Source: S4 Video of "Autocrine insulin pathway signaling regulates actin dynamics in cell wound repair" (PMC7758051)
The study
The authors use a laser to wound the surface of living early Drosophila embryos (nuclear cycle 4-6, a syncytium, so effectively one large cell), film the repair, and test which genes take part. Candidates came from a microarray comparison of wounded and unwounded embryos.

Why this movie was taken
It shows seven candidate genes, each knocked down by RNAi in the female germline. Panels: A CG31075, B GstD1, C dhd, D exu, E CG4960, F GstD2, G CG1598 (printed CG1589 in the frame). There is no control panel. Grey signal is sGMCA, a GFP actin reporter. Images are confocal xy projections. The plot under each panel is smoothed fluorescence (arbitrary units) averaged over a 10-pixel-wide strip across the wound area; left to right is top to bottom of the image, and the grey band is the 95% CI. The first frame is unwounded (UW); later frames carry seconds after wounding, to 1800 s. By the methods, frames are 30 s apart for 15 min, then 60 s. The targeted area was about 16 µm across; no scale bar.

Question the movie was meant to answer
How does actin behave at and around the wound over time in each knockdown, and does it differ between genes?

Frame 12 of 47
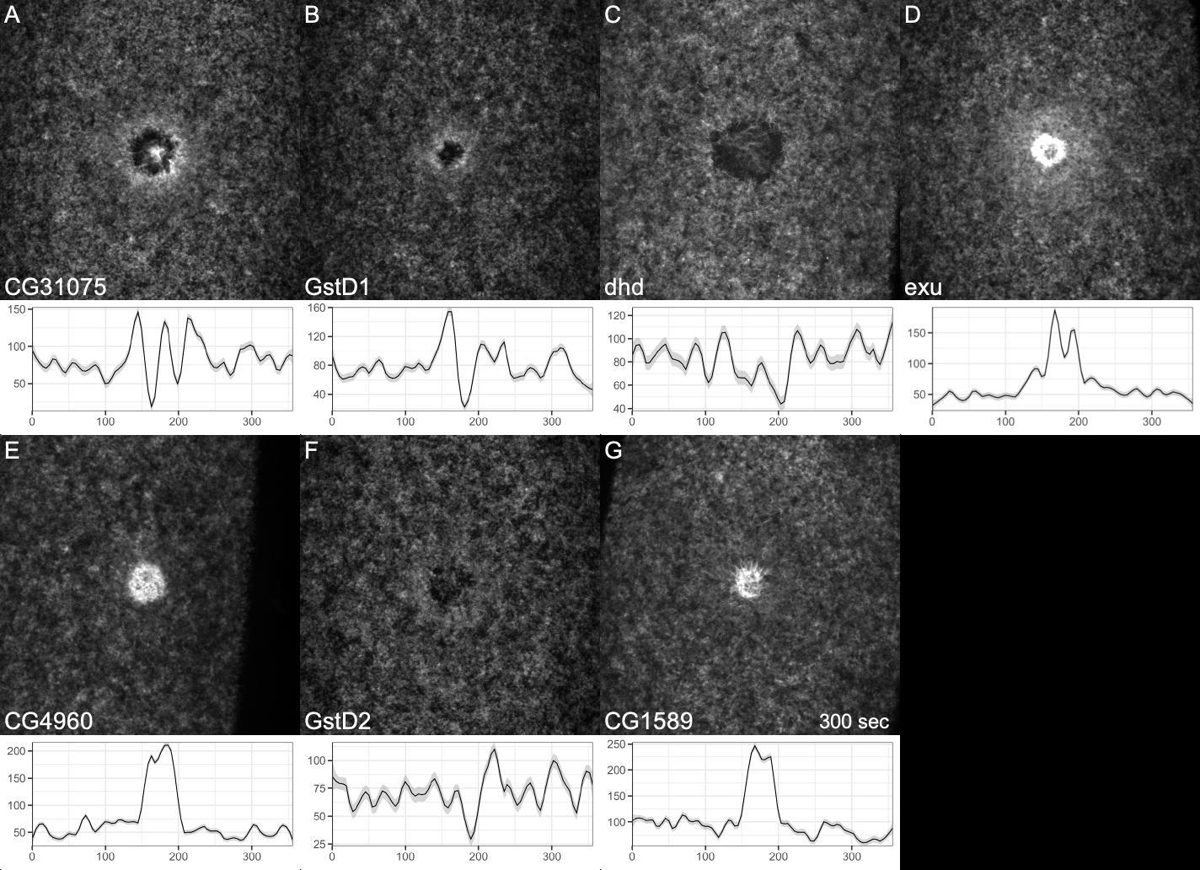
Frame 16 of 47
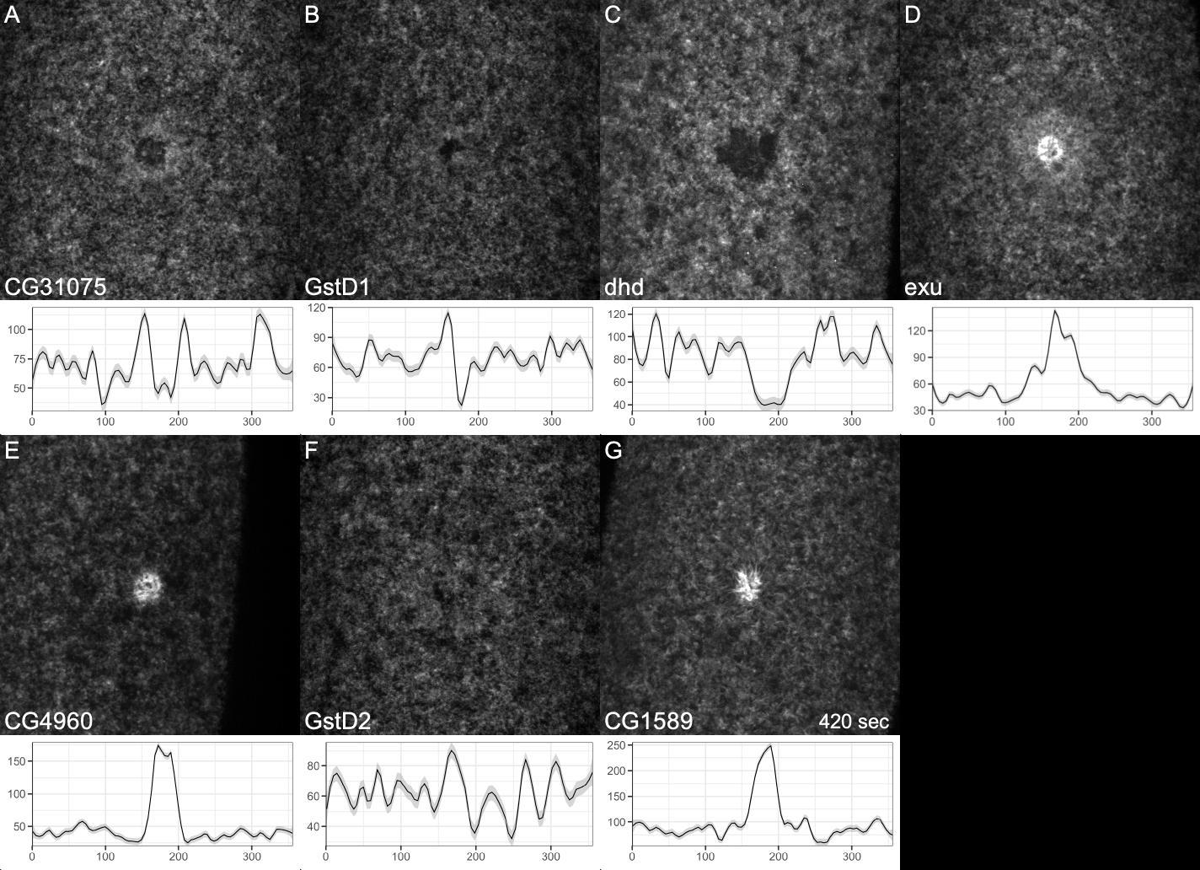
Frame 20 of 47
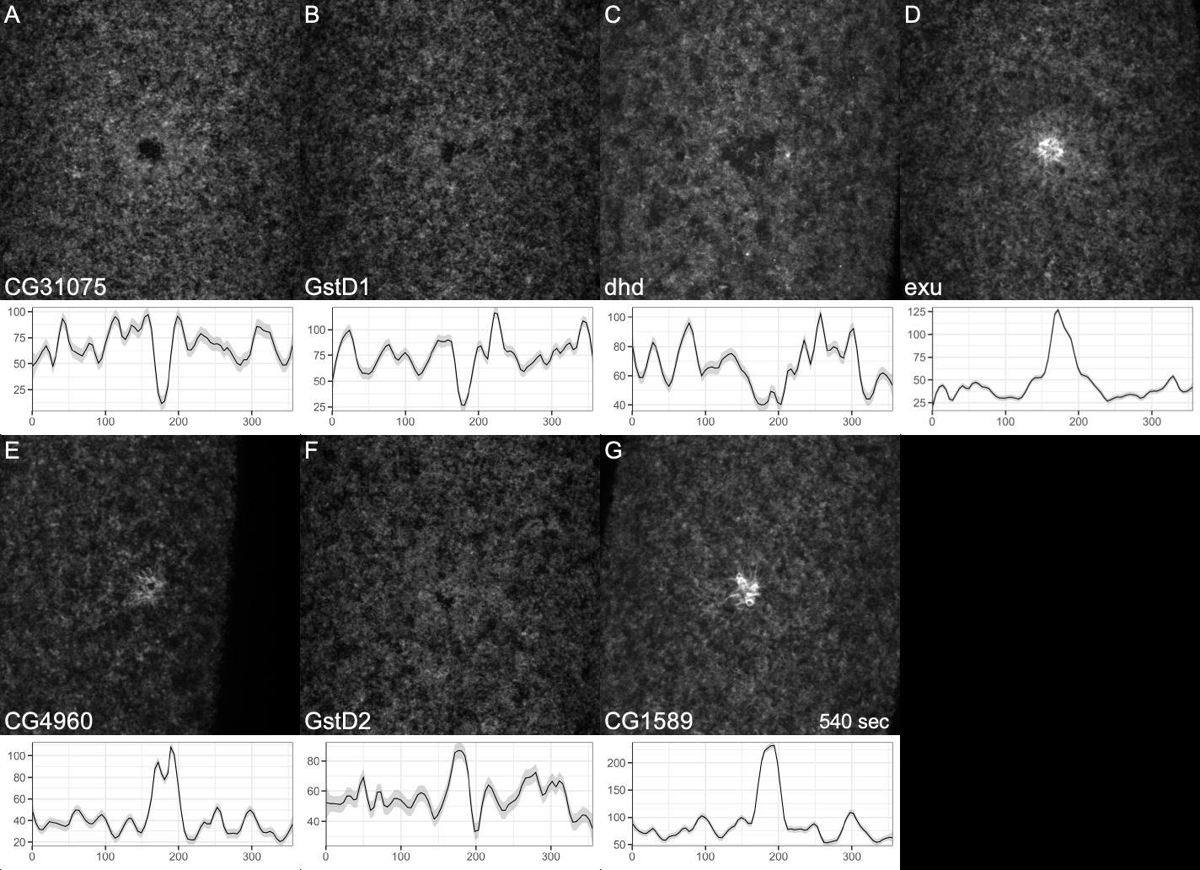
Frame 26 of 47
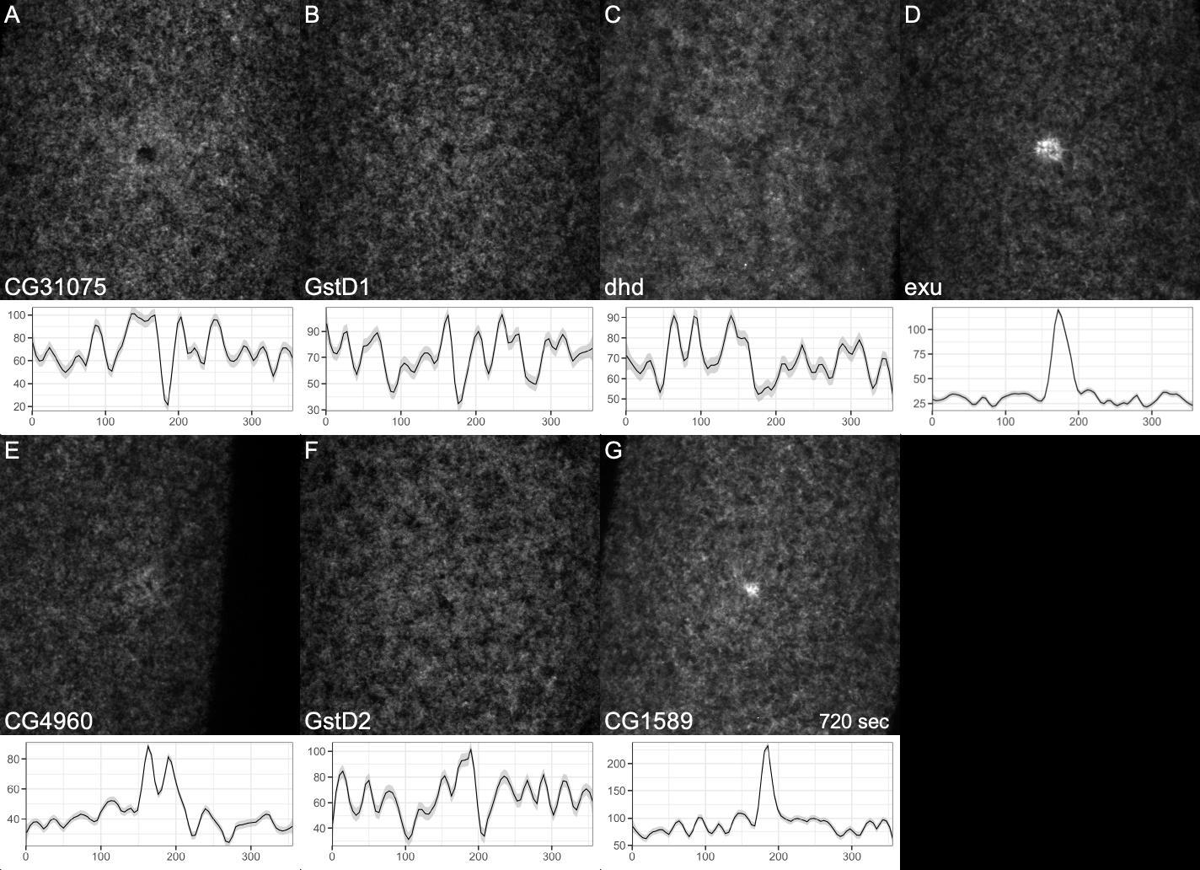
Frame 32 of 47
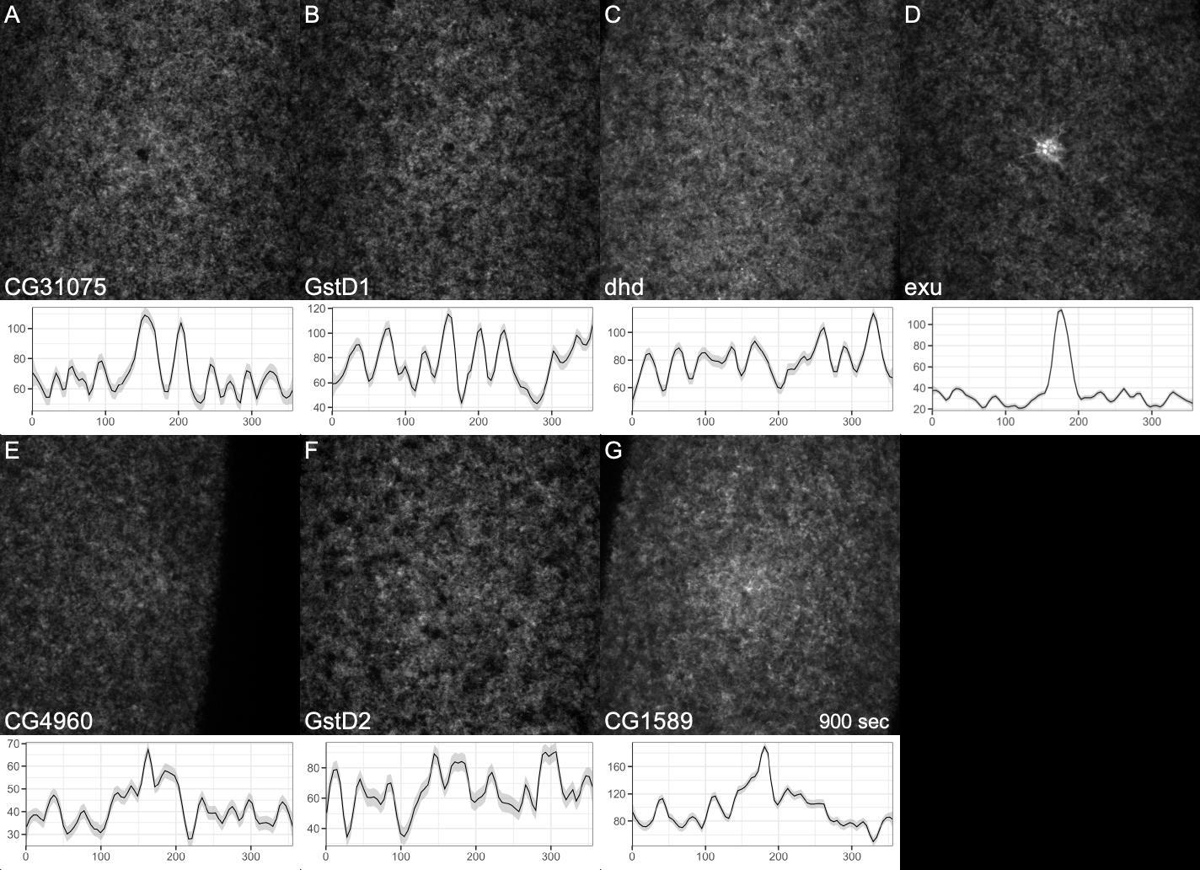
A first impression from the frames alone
Cortical actin rises and falls across whole embryos with a recurrence of roughly 10–12 minutes, so cell-cycle phase may be a hidden variable in wound repair. Seen: the dhd cortex is bright and speckled near 360–420 s, dim near 600–750 s, bright again near 1080–1200 s, dim and smooth near 1320–1560 s, and brighter by 1740–1800 s. GstD2 dims near 1140 s, recovers by about 1440–1500 s and dims again by 1740–1800 s. CG31075 and CG1598 also brighten more than once. The swings reverse and differ in timing between embryos. Known: early syncytial embryos show cortical contractility and flows coupled to nuclear cycles. Inference: the mesh may follow the mitotic clock, so the phase at wounding could help decide early ring versus delayed ring, independently of the gene. The dhd embryo edge shows more when the cortex is bright, so whole-embryo movement or focal drift is a serious alternative.

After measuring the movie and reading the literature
Some fly embryos' actin brightens every ten minutes
Away from the wound, the actin layer brightened and dimmed at least twice in 15 of 27 filmed fly embryos, about 9-10 minutes apart as expected of the nuclear division clock, but the clock link is untested, the first swing is shared by nearly all wounded embryos, and nothing here shows that the rhythm decides how a wound heals.

No nuclear marker, unwounded embryo or repeat per genotype is available, so the link to the cell cycle is inferred. The claim that phase at wounding decides ring timing was tested indirectly and found no support.

What is seen is that actin far from the wound rises and falls across the field in many embryos. In dhd it fell from about 77 to 56 grey levels, rose to 70 near 1140 s, fell to 51 and rose to 62. After 300 s, 15 of 27 embryos in four actin movies show two or more peaks, eight show one and four none. In the main movie only three of seven repeat; dhd has one later peak. The 16 intervals have a median of 570 s and all lie between 420 and 780 s. That is tighter than smooth random surrogates in five of seven settings, but not in two, and only three embryos pass alone.

The opening swing is different. Nearly all embryos brighten one to two minutes after wounding, and 25 of 27 dim between about 360 and 600 s. This is a shared wound or staging effect mixed with bleaching, so the first dhd cycle should not be counted as a free-running one.

A cell-cycle source is the best explanation for the later peaks. The paper cites cycles of about 10 minutes, and once-per-cycle cortical contraction at this stage is known (PMC10645513). A buffer-injected control has three peaks, so no knockdown is required, though at 420-450 s they come faster than 10 minutes. Among 11 strong oscillators, brightening goes modestly with vertical shortening of the surface (r 0.31, p 0.003); over all 27 the link is weak and area strain is not significant. Drug controls do not settle it: cycloheximide abolishes the swings, but alpha-amanitin nearly does too. Embryo movement remains possible, although 17-20 um stacks and flat GCaMP embryos speak against focus alone.

Extrapolated phase explained 2-3% of ring onset and wound size (p above 0.8, n=15). That test is weak. But the paper's repeats of at least ten embryos show ring intensity consistently low in dhd and control-like in exu (Fig 5), and three controls agree (S1 Fig), pointing to genotype.

The passages and figures read do not report the background rhythm. It is most likely known cell-cycle contractility seen in wounded embryos, useful mainly as a warning about a moving baseline. A nuclear marker and wounds at defined phases would decide.

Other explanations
1. Focus drift, rolling or shape change (about 15% as main cause). For: edges appear; S3 control width-intensity r 0.85, CG4960 0.53, GstD2 0.64. Against: 17-20 um stacks; dhd width r -0.02; no such cycles in four GCaMP embryos, though that signal is dominated by decay. Cell-cycle movement could itself be part of the signal.
2. Wound-triggered embryo-wide response only (about 10%). For: shared rise and fall in 25 of 27. Against: does not by itself give later peaks at different times per embryo. Likely right for the first swing.
3. Smooth random fluctuation (about 10%). For: 24 of 27 embryos do not individually beat smooth surrogates; two of seven pooled settings not significant. Against: all 16 intervals fall in 420-780 s versus 50-73% of surrogate intervals from the same window.
4. Bleaching and the 30-to-60 s change at 900 s. For: general decline; several peaks near 1000 s. Against: cannot give repeated reversals; CG1598 and buffer peak before 900 s.
5. Gene-specific effect of dhd or GstD2. Against: seen with other knockdowns and a buffer control.

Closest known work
Nearest opened: PMC10645513, which models published measurements by Deneke et al. 2019 of cortical contraction and flow in each of cell cycles 4-6 (roughly 30 min). Same: stage, timescale, contraction. Differs: flow rather than actin brightness, and no wounds. Left as new: far-field actin brightness recurring in wounded embryos, plus the shared wound-time swing.
Deneke et al. 2019 (PMC6499673): tried, unavailable. Royou et al. 2002: only its title in a reference list, on myosin II recruitment and Cdc2; not read.
PMC9259616 (passages): says pulsed cytoplasmic flows in D. melanogaster are coupled to synchronous divisions.
PMC10036328 (passages): same wound model; the passages returned do not treat cycle phase.
Searches 17 and 30 found no direct study of cycle phase in single-cell wound repair; absence from this open subset is not proof.

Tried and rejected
Phase versus ring onset and wound size: null. Phase clustering: not significant. Wave along the vertical axis: timing offsets mostly under 30 s, not resolvable. Texture as a second readout: correlation with brightness changes sign between embryos. A first coarse flow measure gave larger correlations in some embryos; the validated version weakened them and is the one reported. Varying surrogate smoothness, prominence and window: the spacing result holds in five of seven settings. GCaMP as a movement control: no cycles, but decay dominates.

